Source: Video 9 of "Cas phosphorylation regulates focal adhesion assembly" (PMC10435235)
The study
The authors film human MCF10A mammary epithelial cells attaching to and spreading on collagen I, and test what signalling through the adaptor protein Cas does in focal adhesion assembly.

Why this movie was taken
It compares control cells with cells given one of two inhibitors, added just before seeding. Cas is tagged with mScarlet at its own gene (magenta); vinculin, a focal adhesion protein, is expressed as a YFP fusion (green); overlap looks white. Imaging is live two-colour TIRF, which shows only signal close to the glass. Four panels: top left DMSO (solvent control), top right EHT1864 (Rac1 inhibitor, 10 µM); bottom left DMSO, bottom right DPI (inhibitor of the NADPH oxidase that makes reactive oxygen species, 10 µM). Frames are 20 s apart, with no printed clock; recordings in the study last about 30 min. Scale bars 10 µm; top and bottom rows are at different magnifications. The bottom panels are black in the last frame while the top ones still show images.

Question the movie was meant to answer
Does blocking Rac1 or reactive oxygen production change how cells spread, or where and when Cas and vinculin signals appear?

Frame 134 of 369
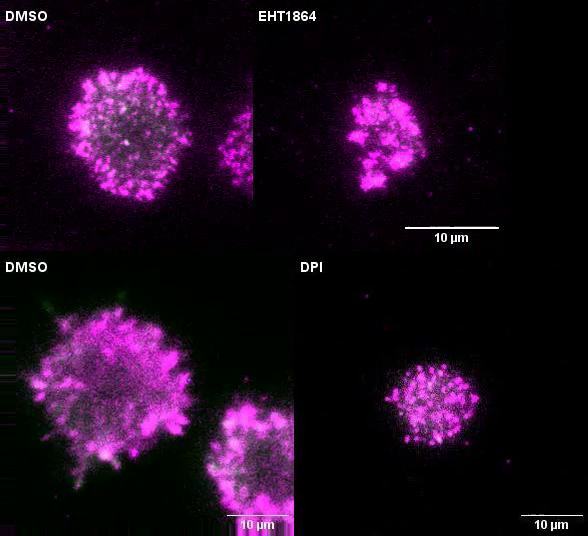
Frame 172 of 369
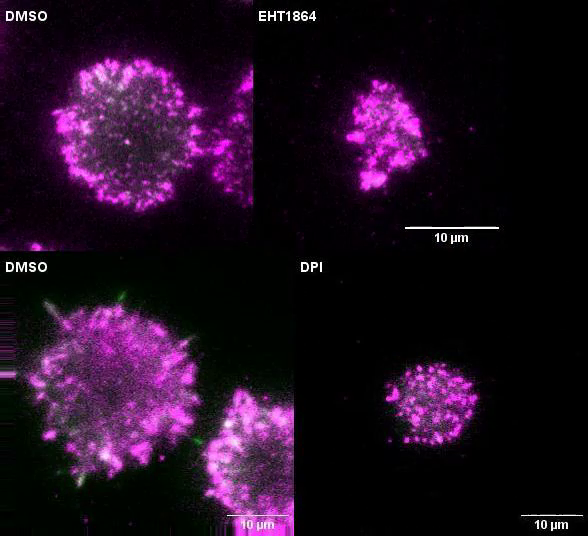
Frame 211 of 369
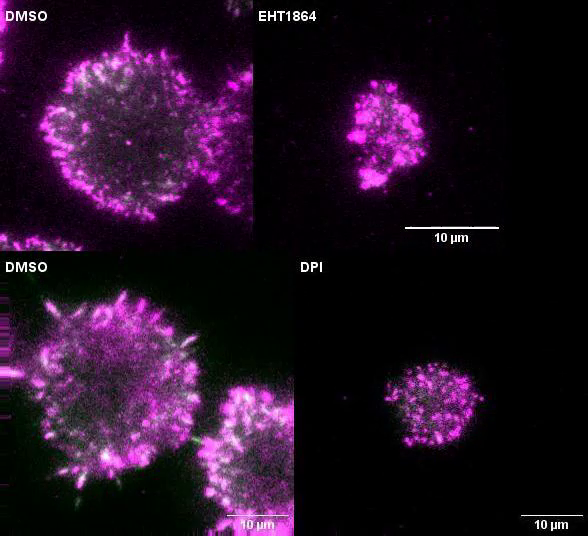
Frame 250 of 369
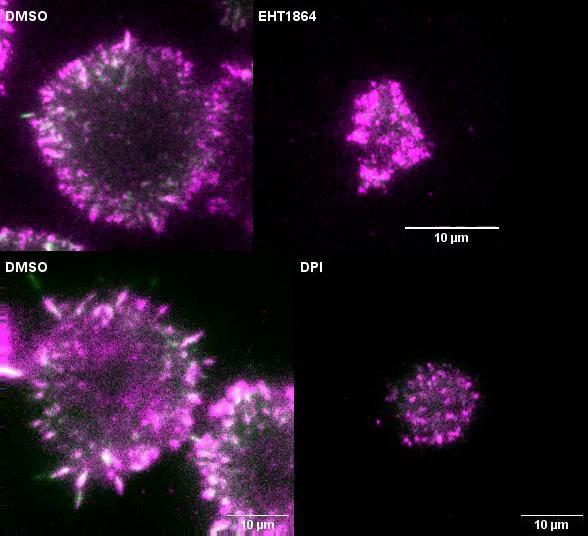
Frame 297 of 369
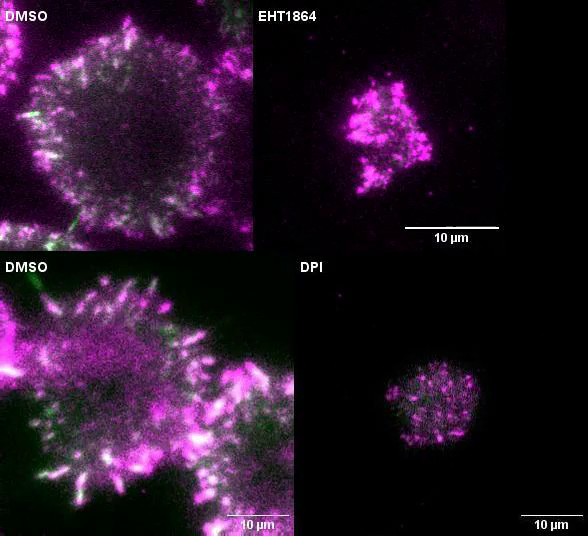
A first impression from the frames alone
A nearly Cas-free vinculin rod bridges two cells before they join. Seen: a short, bright vinculin rod appears in the gap by about frame 167 and stays at the point of closest approach. It remains almost Cas-free to about frame 240 (roughly 5-6 min), pales at 250-251, and the cells close the gap around it by frames 272-293. Other vinculin-led projections on this cell gained Cas at the free edge, so this one behaves differently. Established: vinculin also joins cadherin junctions through alpha-catenin under tension, where Cas is not a core component. Inference: this may be a tensed cell-cell tether or nascent junction lying close to the glass that guides closure, rather than a collagen adhesion. An integrin-based filopodium that happens to lie in the gap remains possible.

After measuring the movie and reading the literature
Vinculin rod between cells is probably ordinary
A bright, Cas-poor vinculin rod does sit in the gap between two spreading cells for about six minutes before they meet, but similar rods also form where no cell lies opposite, so it is more likely a filopodium-type adhesion to the collagen than a special cell-to-cell tether, although no marker was filmed that could prove either.

No test in this movie can decide between a collagen adhesion and a cell-cell tether: integrin, actin, cadherin and a bleed-through control are all missing. What follows rests on shape, timing and comparison.

One vinculin rod does appear between the central control cell and its lower-right neighbour. It is faint at frame 157, clear by 167-178, and whitens at 249-257 as the cells meet around it. Each image is repeated about 4.3 times in the file, so its green phase lasts about 6 min, as the first reader said. It is joined to the rim of the lower-right cell.

It is Cas-poor: 9 of 10 samples from 159 to 236 have a Cas/vinculin ratio at or below 0.62, some near 0.14-0.28, then about 1 at 244-253 and 0.61 at 261. A Cas-channel peak lies in register with the rod, but compression or bleed-through could contribute, so neither 'Cas-free' nor 'contains Cas' is proven early on.

Is it different from other rods? Three rods on the central cell were measured. All three began Cas-poor and two then gained Cas. The top-centre rod, at a clean free edge, stayed at 0.17-0.42 for about 4 min; the proximal top-left rod for only 1-2 min; the distal top-left rod for about 10 min. So one of three lasted as long as the gap rod, and that one has another cell entering a few micrometres away. The claim that the gap rod is unique is therefore weakened, not refuted.

Other movies are mixed. Video 7 has a similar gap rod, which did not clearly gain Cas, and a similar rod facing open space. Video 1's gap rod is Cas-positive. Three further movies gave no clear gap rod in the sampled frames. All of this is by eye.

The likeliest reading, about 70%, is a filopodium-type adhesion later overrun by the lamella, as described in fibroblasts. A cadherin tether remains possible at about 18%. Closure at the rod is expected anyway because both cells are spreading.

The source paper reports Cas before vinculin on average and already plots some vinculin-first regions. Figs 7B and 8C, from this experiment, do not point out the rod. What is left as new is small: in this panel, four of four hand-picked rods ahead of the edge were Cas-poor at first. This sits oddly with Cas enrichment at myosin-X filopodium tips and needs raw two-channel data to test.

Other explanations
1) Cadherin/alpha-catenin tether or nascent junction, about 18%. For: position at closest approach, brightness, 6 min life, a second gap rod in Video 7. Against: first seen at 157-167 while a gap separates it from both Cas-marked edges (thin membrane outside these signals cannot be excluded); Cas-poor rods also at a clean free edge; TIRF favours structures at the glass. No marker tests it. 2) Adhesion of the central cell or overlapping adhesions of both, about 9%. For: the outer tip lies beside that cell. Against: continuity with the neighbour. 3) Colour artefact as a full explanation, about 3%: the vinculin rod persists over many acquired images, but compression, saturation and bleed-through can bias its Cas level in either direction.

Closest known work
Nearest: PMC4167701 (opened in passages): filopodial shaft adhesions in spreading fibroblasts recruit vinculin, grow when overrun by the lamellipodium and live over 10 min. Same: rod ahead of the edge, vinculin, later incorporation. Differs: fibroblasts on fibronectin, beta3 integrin, Cas not followed. PMC6345628 (opened in passages): Cas enriched at myosin-X filopodium tips, vinculin detected in most filopodia, filopodial adhesions give rise to focal adhesions. Differs and partly conflicts: rods here are Cas-poor. PMC10435235 (source, opened): Cas first on average, some regions reversed. PMC3215179, PMC5501900, PMC4661603 (search abstracts only): vinculin at tensed cadherin junctions. Left as new: only that some rods ahead of the edge are Cas-poor for 1-10 min in a few control cells.

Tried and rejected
A fixed-threshold 3D segmentation merged rods with green haze late in the movie and served only to find candidates, so the four measured rods were chosen for being green and are not an unbiased sample. Peak tracking in boxes jumped to cell bodies or the printed label (top-left distal values before 219 and top-centre after 197 discarded). Oriented strips replaced it; negative values mark failed tracking. The Video 7 measurement and the checklist were refused by the call limit. My earlier wording that the top-left distal rod has no neighbour in view, and so meets the refuting condition, was too strong and is withdrawn.

